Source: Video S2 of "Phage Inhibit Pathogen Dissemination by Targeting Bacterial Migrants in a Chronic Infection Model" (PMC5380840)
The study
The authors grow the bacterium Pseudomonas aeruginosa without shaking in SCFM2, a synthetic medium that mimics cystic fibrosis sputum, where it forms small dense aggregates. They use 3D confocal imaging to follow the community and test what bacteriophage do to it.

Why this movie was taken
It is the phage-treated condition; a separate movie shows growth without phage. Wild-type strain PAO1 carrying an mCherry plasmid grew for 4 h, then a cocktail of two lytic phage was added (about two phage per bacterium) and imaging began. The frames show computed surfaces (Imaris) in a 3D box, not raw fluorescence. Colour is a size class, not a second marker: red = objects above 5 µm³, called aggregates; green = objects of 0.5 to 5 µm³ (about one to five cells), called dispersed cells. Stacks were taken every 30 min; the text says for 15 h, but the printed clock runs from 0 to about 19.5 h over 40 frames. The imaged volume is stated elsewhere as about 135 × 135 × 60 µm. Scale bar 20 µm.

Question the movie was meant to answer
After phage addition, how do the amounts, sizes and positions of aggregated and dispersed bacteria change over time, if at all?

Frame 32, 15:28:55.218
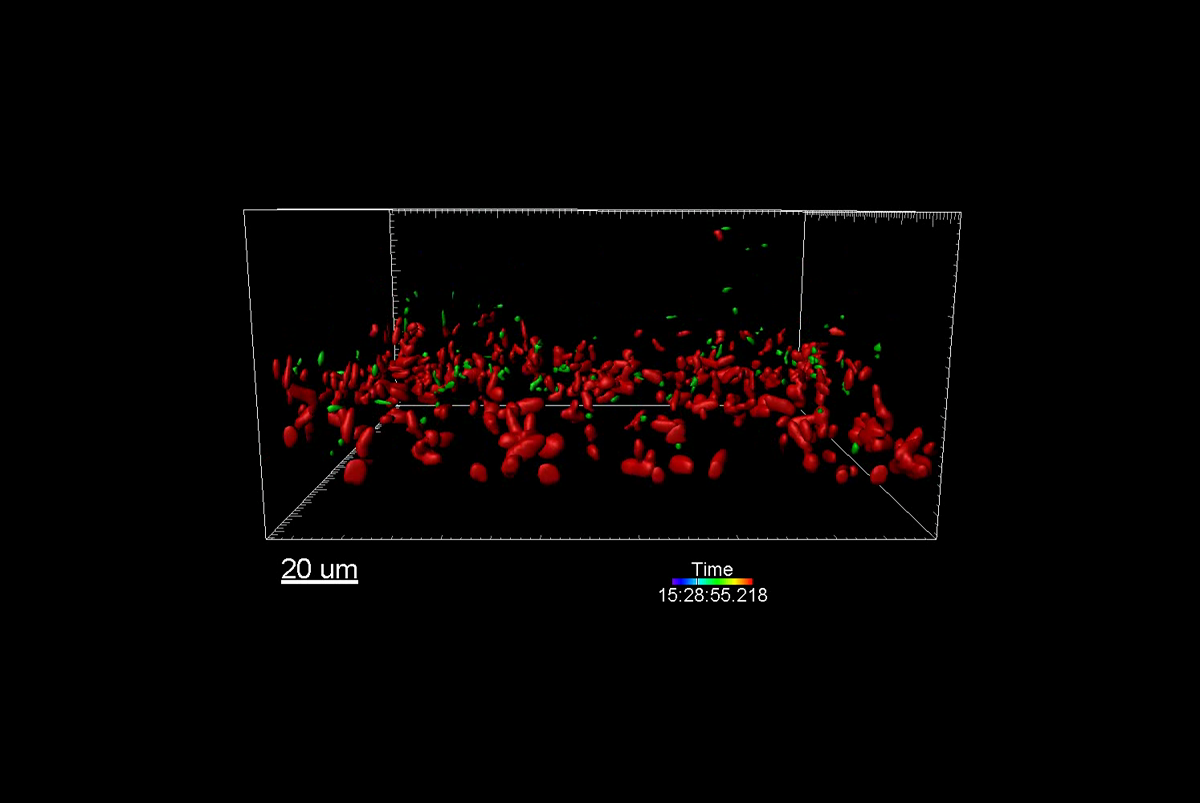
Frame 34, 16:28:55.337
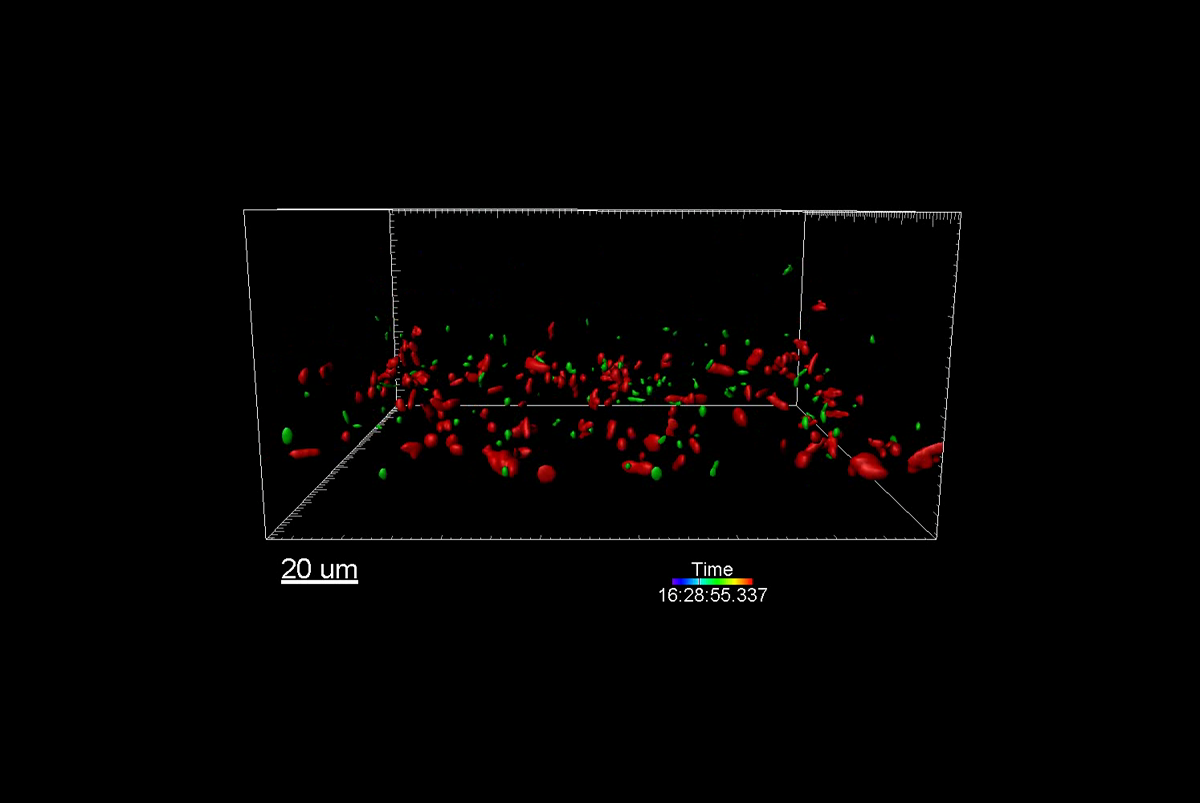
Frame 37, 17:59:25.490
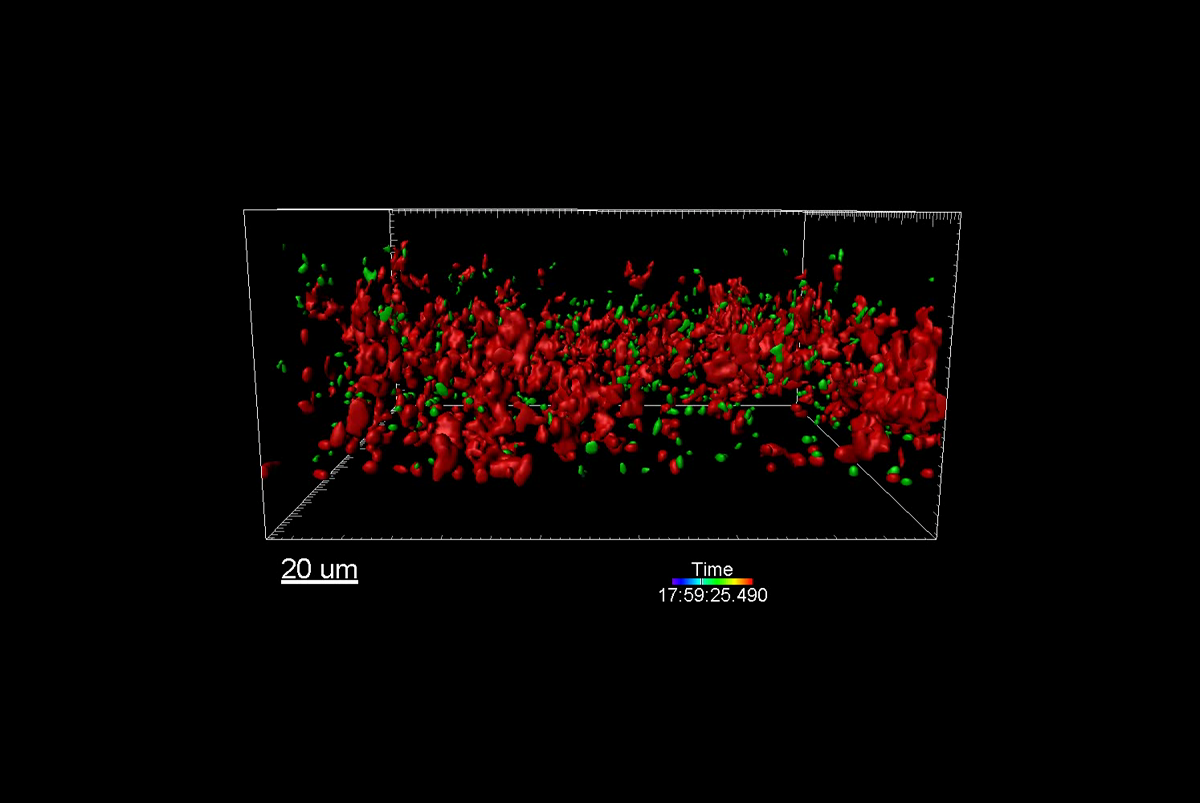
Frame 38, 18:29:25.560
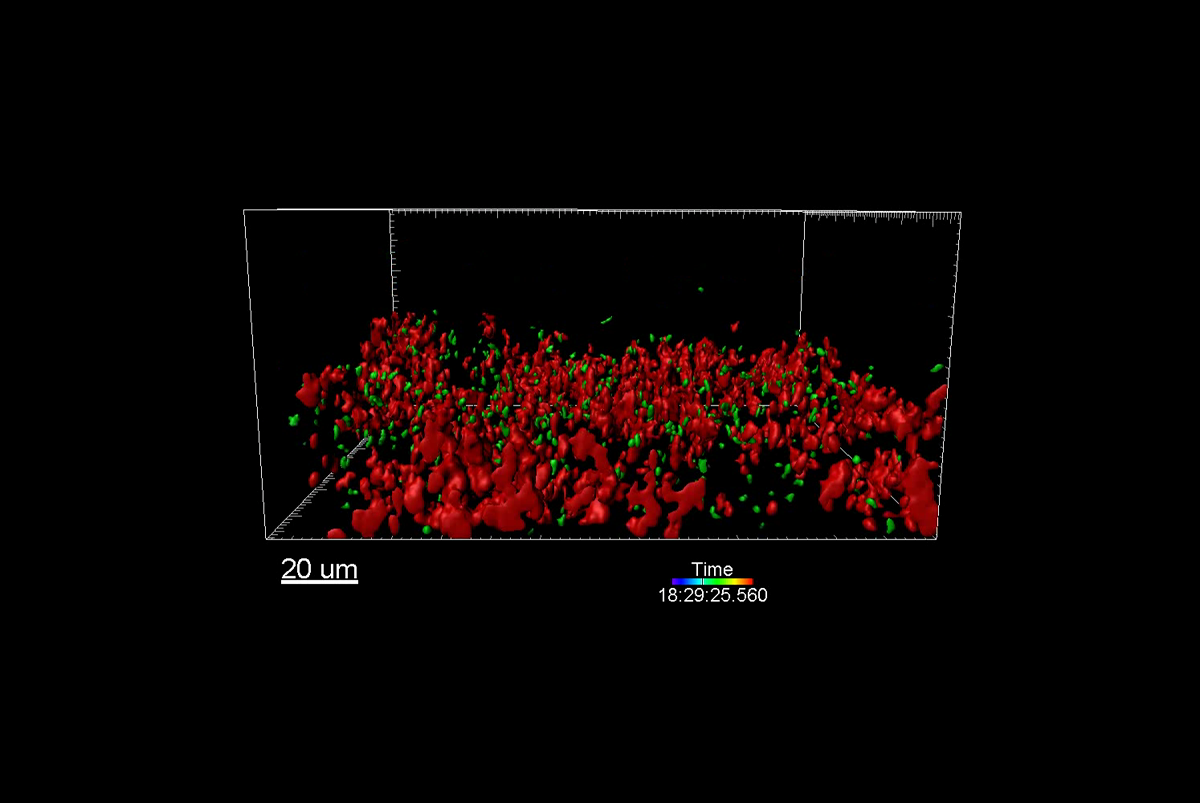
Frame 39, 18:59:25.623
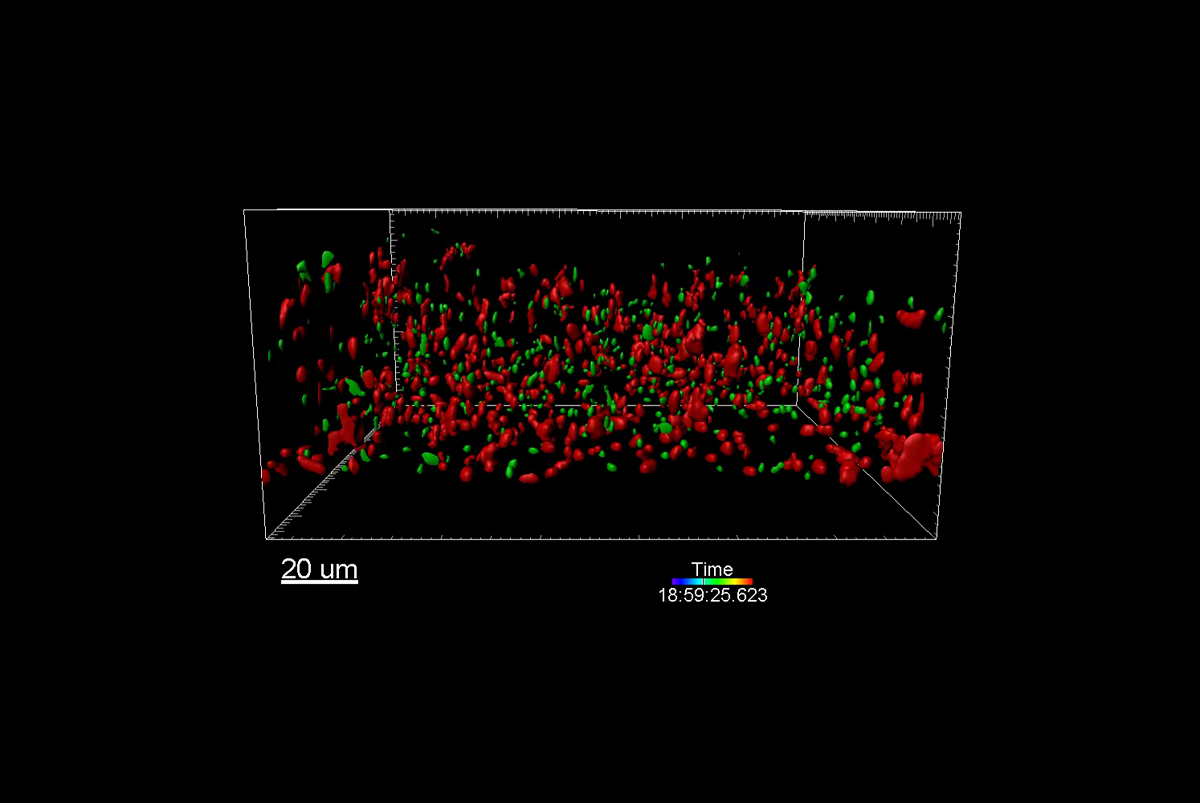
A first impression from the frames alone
Two long-lived floor aggregates shrink in place during the late loss. Seen: both landmarks can be followed at the same sideways position from about 8.5 h and keep roughly the same size, apart from brief mergers. At 16.5 h the rounded one still looks whole. At 17 h it is lens-shaped, and by 17.5 h it is gone. Over the same hour the paired one narrows to a thin rod in its own place. Inference: drift out of the volume cannot explain loss in place, so at least part of the late decline is lysis, shedding from the surface, fading mCherry or a stricter surface threshold. The notes left transport as an equal explanation for the general thinning. These landmarks are the most direct evidence against transport alone.

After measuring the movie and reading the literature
Two bacterial clumps shrink in place late on
In one movie, about 15 to 17.5 hours after viruses that kill bacteria were added, two clumps near the floor shrank where they sat, so drift alone cannot explain their loss, but most neighbouring clumps vanished too abruptly to say, and the movie cannot show whether cells burst, were shed or lost their glow.

The tests that would name a cause, raw intensity at a fixed threshold, a cell-death dye and inactivated phage, cannot be run on these rendered surfaces. What can be tested is whether floor clumps are lost where they sit.

For the two landmarks the answer is yes. The rounded one holds its position from about 8.5 h; the pair is separable only from about 11 h. Between 15.5 and 17 h the rounded clump falls from 22 to 16 px in height, then is absent at 17.5 h. It was already 29% smaller at 16.5 h, when the first reader called it whole. The pair falls from 948 to 373 px before 16.5 h, partly because one lobe separates and turns green, and remains as a thin rod at 17.5 h. A third object shrinks through the red-green size limit and vanishes.

This is not general. Of 10 red front-floor objects in frame 32, these three were seen shrinking in place; eight retained less than 20% of their footprint by frame 36, most without a visible intermediate. Earlier, four of eight were already turning over within 2 h, so movement or merging is normal in this layer. The field stayed registered to frame 36, weakly at the last step. Transport alone therefore fails for three objects and stays open for the other seven.

The untreated movie shows no late fall, but offers no single clumps to compare. Methods give fixed settings and one fixed background value, which argues against a stricter threshold. Plate counts in Fig. S5c are about five logs lower with phage at 18 h, so cells were certainly being killed by then, yet fluorescent biomass fell only by half: fluorescence and death are poorly coupled. Height lost before width is also what dimming of an axially blurred object would give. Half an hour later, red area jumps 4.3-fold and registration fails, too fast for growth; detection or material in this well is unstable.

I favour local phage-related loss, by lysis perhaps with shedding, at 55%. That is inference. The paper already reports and plots smaller and fewer aggregates at 18 h, and its time courses show dispersed biomass only, ending at clock 15 h. Attack from a colony surface is known from a model and E. coli work. What remains new is the timing and course of three objects in one movie, a modest addition.

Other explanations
1. Fading mCherry, local optics or a detection change in this well only, about 22%. For: A loses height but not width (22, 18, 16 high; 22, 19, 23 wide), as a dim, axially blurred object would at a threshold; the frame 36-37 jump. Against: fixed background and settings, untreated movie flat, staggered loss by picture band, and A not reappearing in frame 37, although registration is lost there, so this last point is weak.
2. Dispersal or shedding without lysis, about 13%. For: green in the front-floor band rises 129 to 794 px over frames 32-36. Against: part of that is red remnants crossing the 5 cubic micrometre limit (B's lobe, the rod). The paper reports no sharp dispersal with phage, but its plot ends at clock 15 h.
3. Transport or whole detachment, about 10% for these three objects; it remains open for the other 7 of 10. For: 4 of 8 objects turned over earlier, B shifts and tilts at frame 36, A's last step is abrupt. Against: shrinkage at fixed position before that and registration.

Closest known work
Nearest: PMC5380840 (source, opened). Same system; late fall in aggregate size, number and viability after phage, as end-point averages. Left as new: only the timing and in-place course of 3 objects in one movie.
PMC7035299 (opened, passages): model in which phage attack colonies from the surface, inner cells are shielded and survival needs a critical radius; modelling, not sputum aggregates. It cites Eriksen 2018, which I did not open.
PMC12219745 (opened, passages): E. coli experiments and simulation, phage lyse mainly the biomass periphery; different organism and geometry.
PMC3386622 (opened, keyword lookup returned no match; abstract only): theory of phage vulnerability of microcolonies.
PMC13082703, PMC11831127, PMC8346279 (abstracts only): phage in E. coli biofilms.

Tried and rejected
Field or focus shift through frames 34-36: not supported, though registration at 35-36 is weak; the same correlation fails at 36-37, so it can detect a break, and mean height detects the 50-px offset of frames 14-22.
Instrument-wide decline: not supported by the untreated movie. Both movies dip in the first 1.5 h (20,815 to 14,598 and 17,951 to 12,648 px), so an early dip is not phage-specific.
General in-place shrinkage of all floor objects: rejected; seen in 3 of 10, and centroid matching found few matches.
Return of landmarks after frame 37: cannot be tested. A frame 36-39 correlation of 0.23 was not borne out by object matching (0.26 against null 0.21); a red object near B in frames 39-40 may be new or B.

